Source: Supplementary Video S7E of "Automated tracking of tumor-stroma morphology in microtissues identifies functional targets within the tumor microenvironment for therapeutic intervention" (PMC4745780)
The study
The authors grow human prostate cancer cells (LNCaP) with cancer-associated fibroblasts (PF179T) in a thin layer of extracellular matrix, film them live for about two weeks, measure both cell types automatically, and test small-molecule inhibitors.

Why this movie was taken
It is one of a set comparing a DMSO control with several inhibitors, here PF-573228, a focal adhesion kinase (FAK) inhibitor, at 3 µM. Cells are in a 1:1 Matrigel/collagen mixture; compounds were added after 4 days of culture. Left: green fluorescence of the GFP-expressing fibroblasts; the caption says the LNCaP spheroids are not visible. Right: the same field after automated segmentation (local adaptive thresholding), with detected fibroblast regions white on black. Incucyte images were generally set to one per hour; the exact interval here, the culture time of the first frame and the scale are not stated.

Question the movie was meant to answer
How do the number, shape, covered area and movement of the fibroblasts behave over time in a co-culture given this inhibitor?

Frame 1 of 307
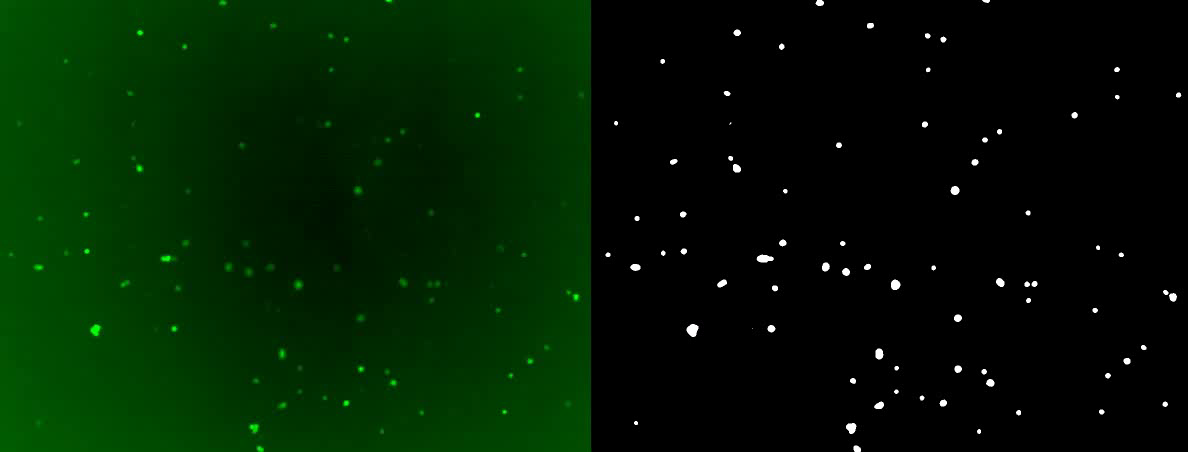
This culture pairs two cell types in a thin Matrigel/collagen gel: LNCaP tumour cells, unlabelled and invisible here, and cancer-associated fibroblasts that report their position through GFP. Fibroblasts normally grip collagen and laminin through integrins, and FAK gathers at those adhesions, autophosphorylates and recruits Src. That signalling helps adhesions turn over, so a cell can extend protrusions, pull on fibres and crawl; it also supports survival and proliferation. In other 3D cultures, fibroblasts become long spindles, link into networks and contract the matrix, often drawing tumour cells together. PF-573228 blocks FAK's catalytic activity, so the experiment asks how much of this spreading, movement and expansion depends on it.

For now the fibroblasts are sparse and mostly solitary, with a few touching pairs or small clumps. Nearly all are compact and round, without visible long processes, as expected of cells recently embedded in gel that have not yet built adhesions strong enough to elongate. This is probably an early stage, before the day 4 drug addition, so the roundness should not be credited to FAK inhibition. Cells differ in brightness, perhaps through GFP level or depth in the gel; uneven background makes the faintest ones hard to count, although segmentation recovers many.

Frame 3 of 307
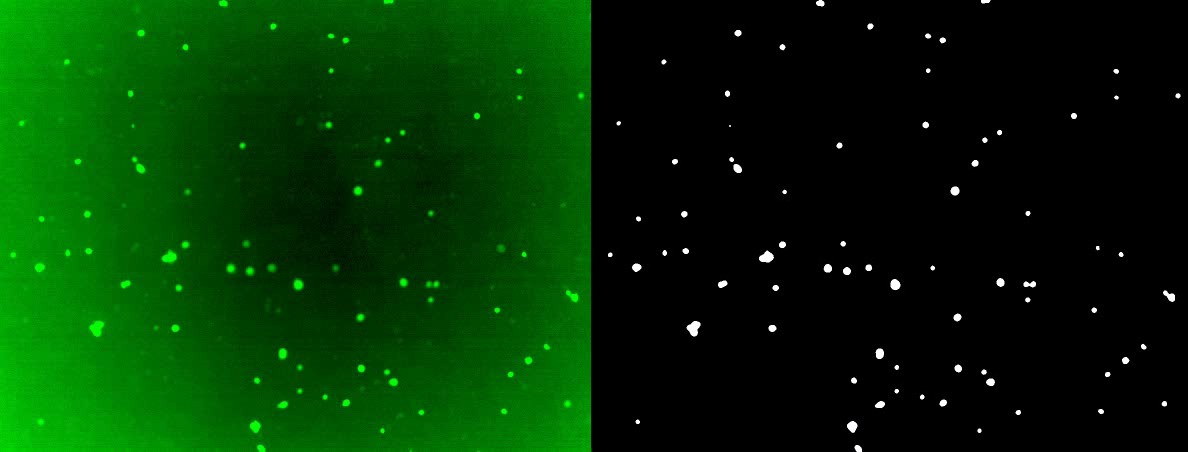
The fibroblasts are still in their rounded, weakly spread state, and almost every cell can be matched to the same neighbours as before. None has extended a long process or crawled a clear distance, so polarised adhesion and traction have not visibly begun. GFP looks much stronger in the last frame, but the background brightens with it, so this is exposure or display scaling rather than a burst of expression; the segmented areas barely change.

The small clusters are less static. The largest clump, on the left, goes from compact to three-lobed, and the elongated cluster above it changes outline, probably as touching cells shift, round up or put out short blebs. Division cannot be excluded, but no clean daughter pair appears.

Cells near the margins also shift very slightly inward together. That coordinated movement suggests the gel settling or slightly shrinking, or a small optical change, rather than individual migration.

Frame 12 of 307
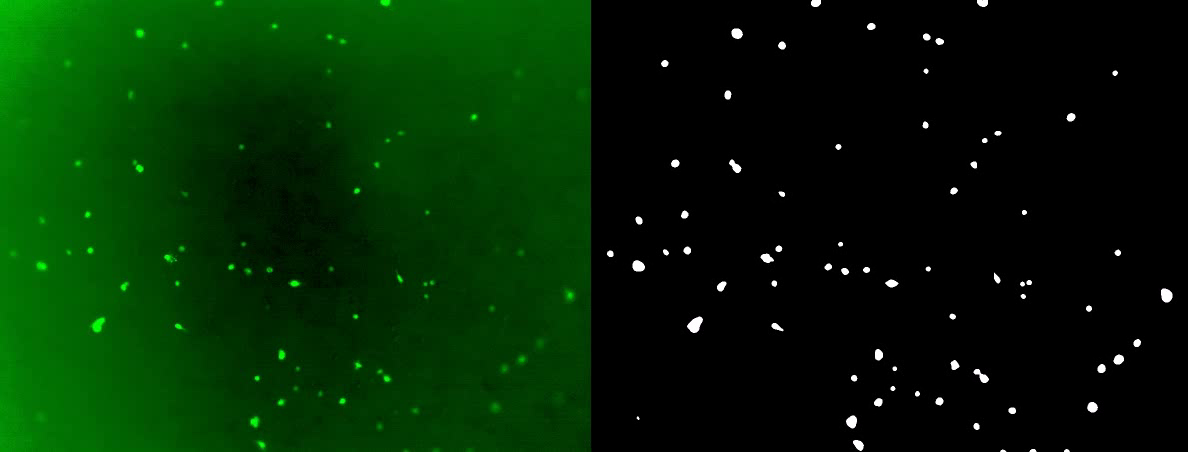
A few fibroblasts are beginning to polarise. The cell just right of the largest clump, round until about frame 9, now has a short tapered process; another right of centre has become a slim spindle, and one nearer the middle is drawn out at both ends. This probably marks the first integrin adhesions strong enough for actin to push out protrusions against collagen. Most cells remain compact, and none has clearly crawled away from its neighbours.

The largest clump smooths from three lobes into an oblong, suggesting that its cells are compacting together. The cluster above it now resolves into bright grains, either several small cells or a blebbing, fragmenting one.

Margin cells on the right and below keep shifting inward, and new ones enter at the lower edge, which favours slight gel shrinkage over individual migration, though drift remains possible. Larger segmented areas on the right reflect defocus, not spreading, and the faint cells lost there need not have died.

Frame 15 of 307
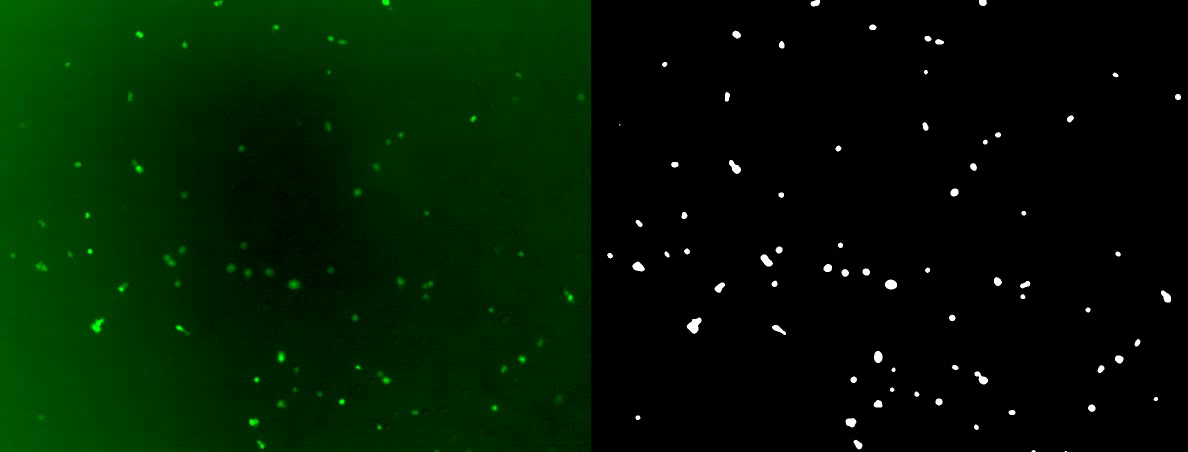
The fibroblasts are holding their positions, with only limited polarisation and still no clear crawling. The cell just right of the largest clump keeps its tapered process across these frames, so at least this protrusion is stable, probably anchored to matrix through integrins. The largest clump becomes knobbly and lobed again, so its smoothing was not lasting compaction; its cells are probably still shifting or blebbing while in contact.

The two other early spindles, near the middle and right of centre, now look round, but that region has blurred, so retraction cannot be inferred. Conversely, marginal cells have sharpened: a right-edge cell appears elongated, and faint cells return to the segmentation, showing that some earlier losses were not deaths. GFP dims with its background, which does not indicate lost expression.

The inward movement of the margins has stopped. Cells now share only a very small downward shift, which is drift. That does not undo the earlier reading: from frame 3 to 12 the spacing between cells shrank by about 1% in both directions, which drift alone cannot do, so slight gel shrinkage, or a small optical change, still fits that interval.

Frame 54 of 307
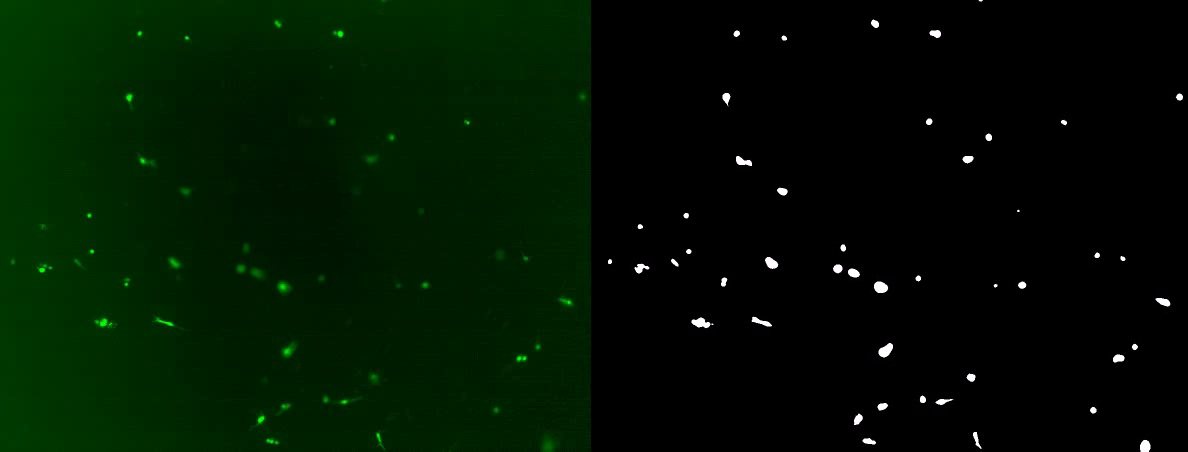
The fibroblasts are diverging: a minority polarise while others disappear. The spindle beside the largest clump changes ends: its process points away from the clump at frame 15, toward it at 18, and by about 35 the cell is drawn out both ways, having shifted slightly toward the clump. It therefore withdraws one protrusion and builds another within a few frames, as a cell testing the matrix would. Slim cells also appear near the lower edge. This fits actin-driven protrusion held by integrin adhesions. Not every extension lasts: one lower-right cell is branched or slender through frames 35 to 47, then looks compact again, though blurred.

Detected regions fall from roughly 70 to 45. Focus changes and joined neighbours explain some of this, since the row near the middle closes up and two touching cells to its left become one region. A left-hand cell, however, dims and vanishes by frame 35 while nearby cells stay sharp, so it may have died or left the focal plane. The small left cluster breaks into bright grains again, possibly through blebbing or fragmentation.

Without a known drug time, neither the losses nor the limited spreading can be assigned to FAK inhibition.

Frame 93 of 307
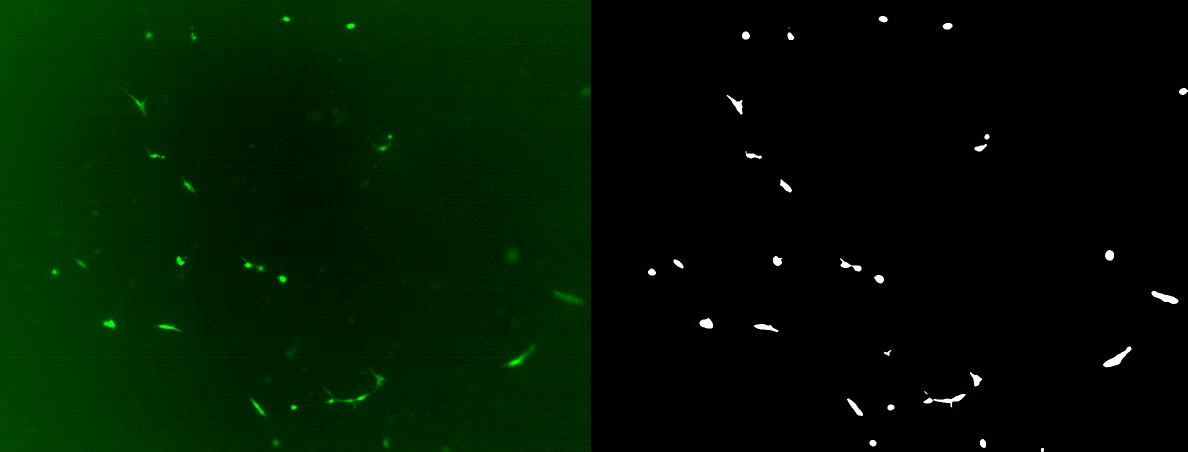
The surviving fibroblasts are shifting from round to spread, and neighbours are starting to link. The upper-left cell polarises by frame 61 and has a long process by frame 73. The close pair at lower right becomes one elongated body, as cells that overlap or align would. Near the bottom, a spindle lengthens toward a branched cell until they appear to touch around frame 87; by frame 93 the segmentation separates them again, so contact may be weak or transient. Most bodies stay put, so the cells are reaching through the matrix, probably by integrin-anchored protrusion, more than crawling.

Meanwhile detected regions fall from about 45 to below 30. Several small, round cells disappear, including two right of centre and one at lower right, possibly from death without firm adhesion, though merging and focus contribute.

At one frame per hour from plating, drug would arrive near frame 96, so this spreading could precede FAK inhibition; that timing is unconfirmed.

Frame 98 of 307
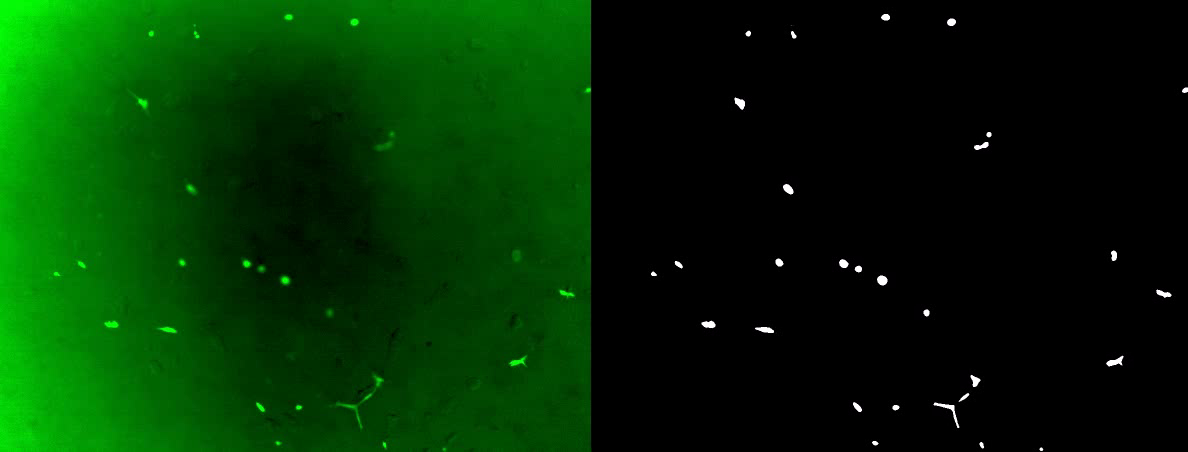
The fibroblasts change abruptly between frames 96 and 97: several pull in and round up as background fluorescence jumps and turns mottled. The upper-left cell's body thickens around a shorter process, the irregular cell left of centre becomes smooth and round, and the long lower-right cell shortens; total segmented area drops by about a fifth. Loss of adhesion or raised contractility could do this. At one frame per hour from plating this is about day 4, so the jump probably marks drug and medium addition. The companion movie that is probably the DMSO control brightens at the same frame and its fibroblasts withdraw too, so fresh medium, handling or cooling is enough to explain the rounding, and FAK inhibition is not shown by it.

Protrusion has not stopped. The spindle near the bottom lengthens a downward arm from frame 93 to 98, becoming three-armed, while its link to the branched neighbour rejoins in the segmentation at 94 and 95, then separates again.

The small cell below the upper-left one fades from frame 94 and is gone by 97, before the jump, while neighbours persist; death with GFP leakage is likely.

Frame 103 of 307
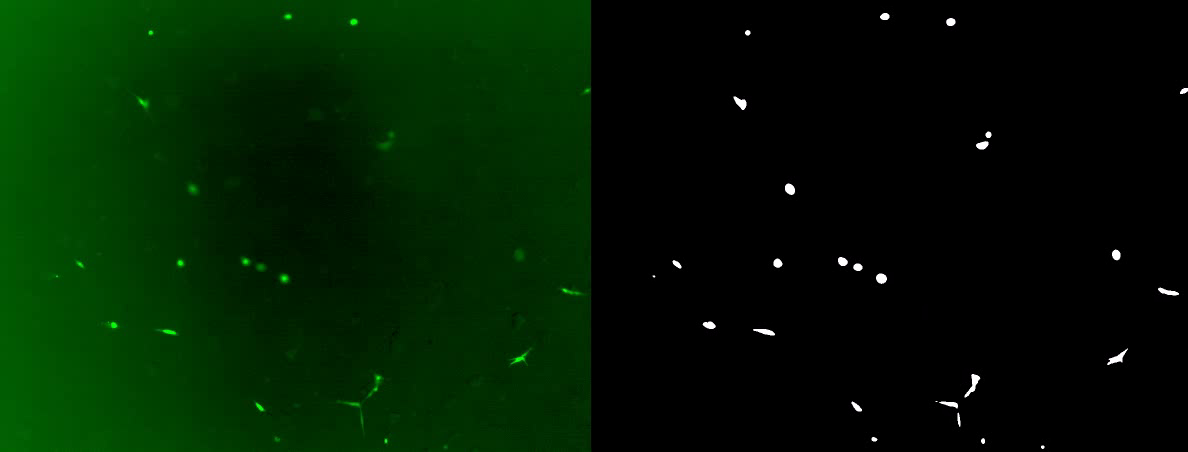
The fibroblasts are recovering from the rounding seen around frame 97, so whatever disturbed them did not permanently disable adhesion. The lower-right cell stays short until about frame 100, then extends again, becoming a small branched spindle by 103; the right-edge cell and the spindle beside the largest clump also lengthen. This begins while the background is still bright, so better contrast alone cannot explain it. Renewed actin protrusion on integrin adhesions is likely. If FAK inhibitor is already present, it has not blocked protrusion, but bodies still barely move.

The sharp background drop at frame 103 is probably display scaling laid over a real, slower decline, because the background stays above its level before frame 97. In the presumed DMSO control it also jumps at 97 and then falls more gradually, so the plate-wide medium event still stands.

The three-armed cell keeps its arms, and its upper neighbour reaches toward it without securely joining.

Losses continue among compact cells: a round one at the bottom centre is bright at frame 99 and only a ghost at 100, as in sudden GFP leakage, and grains near the top shrink away by 101, as dying fragments might. A faint cell above the three-armed one also drops out at 99, perhaps through focus.

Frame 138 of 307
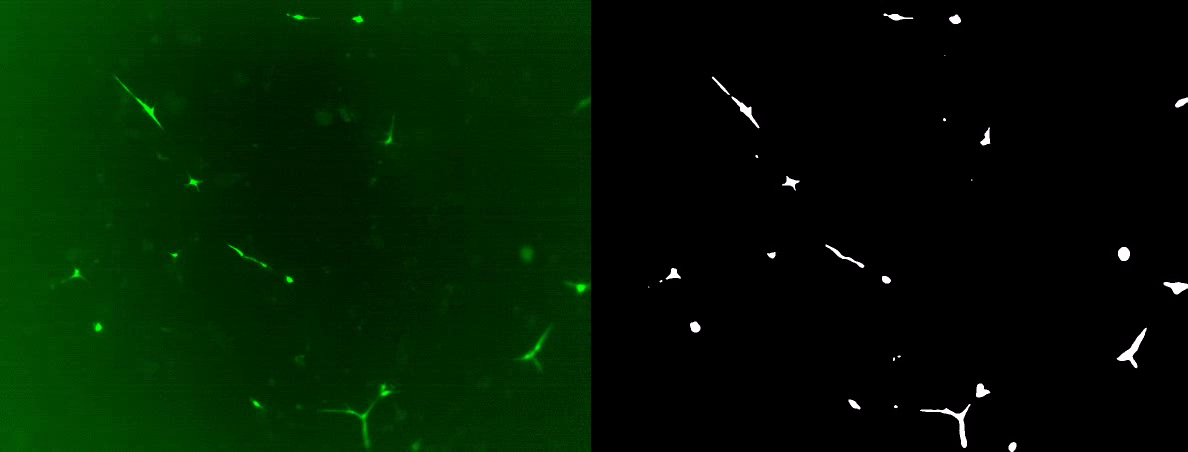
The remaining fibroblasts are shifting from rounded to spread. The upper-left cell lengthens in both directions while its body stays near place, and the lower-right cell draws out a long arm and becomes Y-shaped. The first two cells of the central row sharpen into points from about frame 107 and form one slender body by 121, through alignment or contact; the round cell left of centre sprouts short spikes and is a four-pointed star by 138, and a top cell forms a spindle. Sharper focus helps reveal this, but the arms keep lengthening afterwards, so protrusion is real, probably actin-driven and anchored by integrins.

If inhibitor is present, FAK activity is not essential for this spreading. In other work, fibroblasts with kinase-dead FAK are very elongated in dense 3D matrix but transmit force to collagen poorly [PMC5311912]. Spreading is weaker than in the probable DMSO control: over these frames segmented fibroblast area roughly doubles there but grows by about half here, partly because cells are still being lost.

Spreading does not guarantee persistence: the spindle beside the former clump is bright at frame 121 and a ghost by 126, probably through death with GFP leakage, while its round neighbour creeps away. A small round cell near the top left is also lost by 138.

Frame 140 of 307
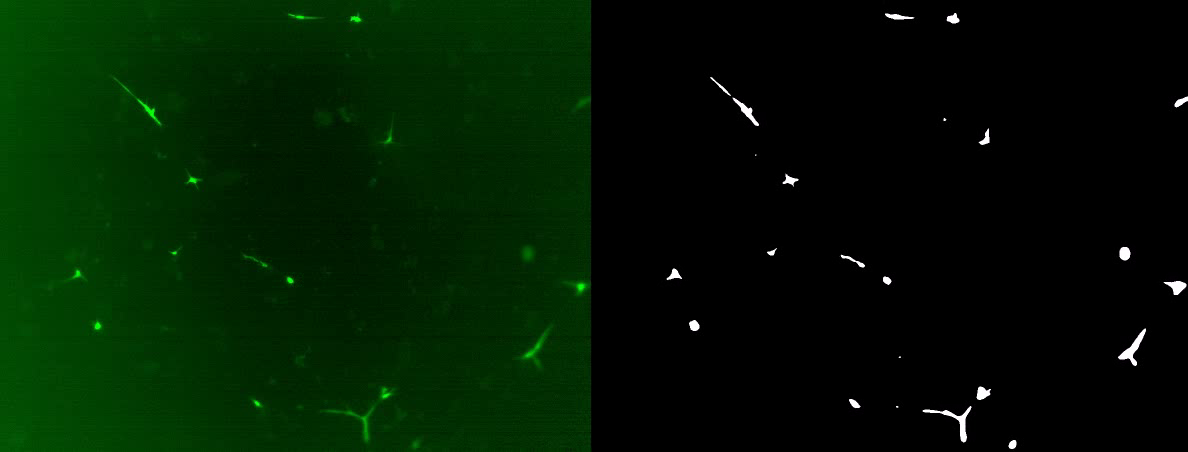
One fibroblast of the slender central pair abruptly loses its GFP between frames 138 and 139. These were two separate round cells at frame 103 that later lined up; now the bright upper-left half drops to a faint ghost in the same place, while the lower-right half stays near the round neighbour and, by frame 140, is dimmer. An arm torn from its adhesions could recoil this fast, but it should gather cytoplasm into the body rather than leave a ghost behind. Death of one cell with GFP leakage is therefore more likely, though breakage of a single cell cannot be excluded.

The other spread cells hold their shapes: the upper-left spindle, the star and the three-armed cell near the bottom keep their arms, so this is not a culture-wide collapse. The small cell left of the central row seems to extend a short process.

Background brightens at frame 139 and reverts by 140 without general rounding and without the mottled shadows seen at frame 97, so this is probably an exposure or display change rather than new medium.

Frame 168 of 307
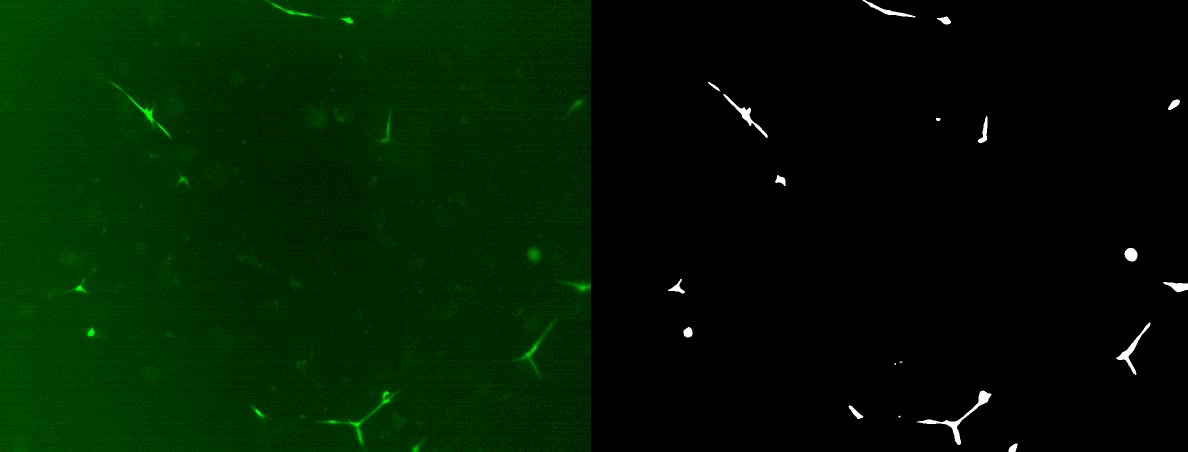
Fibroblasts in the centre are dying one after another while those elsewhere keep their arms. The small cell left of the central row is bright at frame 152 and gone by 154. The remaining slender central cell beads and fades to a ghost by about 157, favouring death over arm recoil as the explanation for its earlier break, and showing that spreading does not ensure survival. Its round neighbour stays bright until 161, then becomes a dim remnant in place by 163. Such fading without displacement suggests membrane rupture and GFP leakage. The star-shaped cell loses points and dims by 168 but is still present, so it may only be withdrawing.

Survivors still remodel: the upper-left spindle extends its lower arm, and the top spindle lengthens toward its neighbour. The lower-right cell resolves into two bright bodies in line at frame 149, either a dividing cell or two aligned cells, as its short side arm fades; that arm lengthens again by 163. The three-armed cell stays joined to its neighbour in the segmentation from about 152, suggesting a more durable contact.

FAK inhibition could weaken adhesion-dependent survival, but similar losses began before the likely dosing at frame 97.

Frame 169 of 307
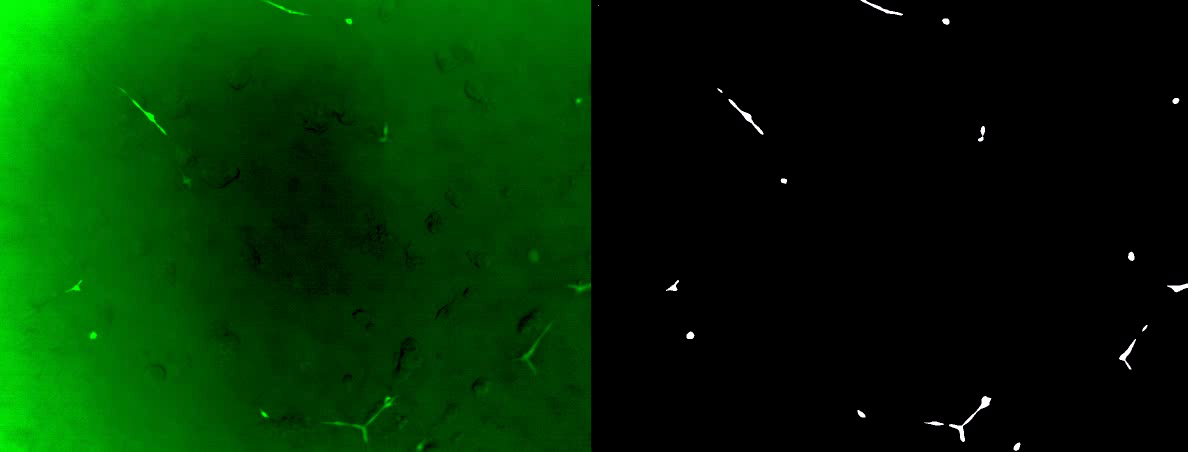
The fibroblasts respond abruptly, across the whole field, much as they did at frame 97: they withdraw fine processes within a single frame. The upper-left spindle loses the short spikes around its body and becomes smooth, its long arms only slightly shorter. The top spindle shortens away from its now rounded neighbour, and the upper right-edge cell rounds up. Segmented area drops by about 40%, more than at 97. Raised contractility or weakened adhesion would explain this. The three-armed cell keeps its arms, so its anchorage holds; elsewhere, bright background may hide thin, dim arms and exaggerate the drop.

Background fluorescence rises unevenly, and sharp dark patches appear, as fainter ones did at 97; several lie where hazy bodies were faintly visible before, so they are probably spheroids excluding freshly added fluorescent medium. The 72-frame spacing from frame 97 would be three days at hourly imaging, fitting medium or inhibitor addition at day 4 and renewal here.

The probable DMSO control brightens and loses about a third of its segmented area at the same frame. The withdrawal is therefore a general reaction to fresh medium or handling, not a specific sign of FAK inhibition.

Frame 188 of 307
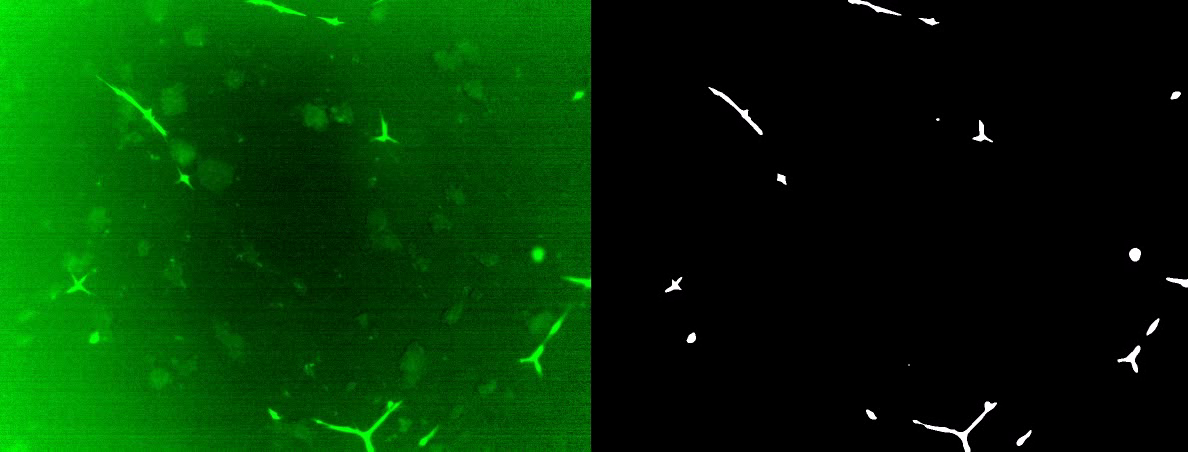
The fibroblasts are rebuilding protrusions after the abrupt withdrawal at frame 169, as they did after frame 97. The upper-left spindle regains its body spikes by about frame 182 and lengthens its upper arm. The former star below it, reduced to a dim dot at 169, becomes four-pointed again, so it had withdrawn rather than died. The left-hand cell goes from triangular to a cross by 188, and the upper cell right of centre gains three arms. At the top, the rounded cell elongates toward the spindle. Better contrast exaggerates this, but the new arms suggest renewed actin protrusion on integrin adhesions. If the inhibitor is present, spreading persists despite it.

Most bodies barely move and no fibroblast is clearly lost. The exception is at lower right, where a thick swelling that lay against the cell body at 168 sits well out along the upper arm by about 174: either cytoplasm carried outward or a second, aligned cell sliding away. One bright right-hand cell stays round.

The dark patches become hazy, lobed bodies in place as background fades. Similar bodies were already faintly bright, and smaller, before frame 169, so they are probably LNCaP spheroids that are growing and that stand out dark only while the medium around them is fresh and bright. Fibroblasts beside them might be in contact, but this plane cannot prove it.

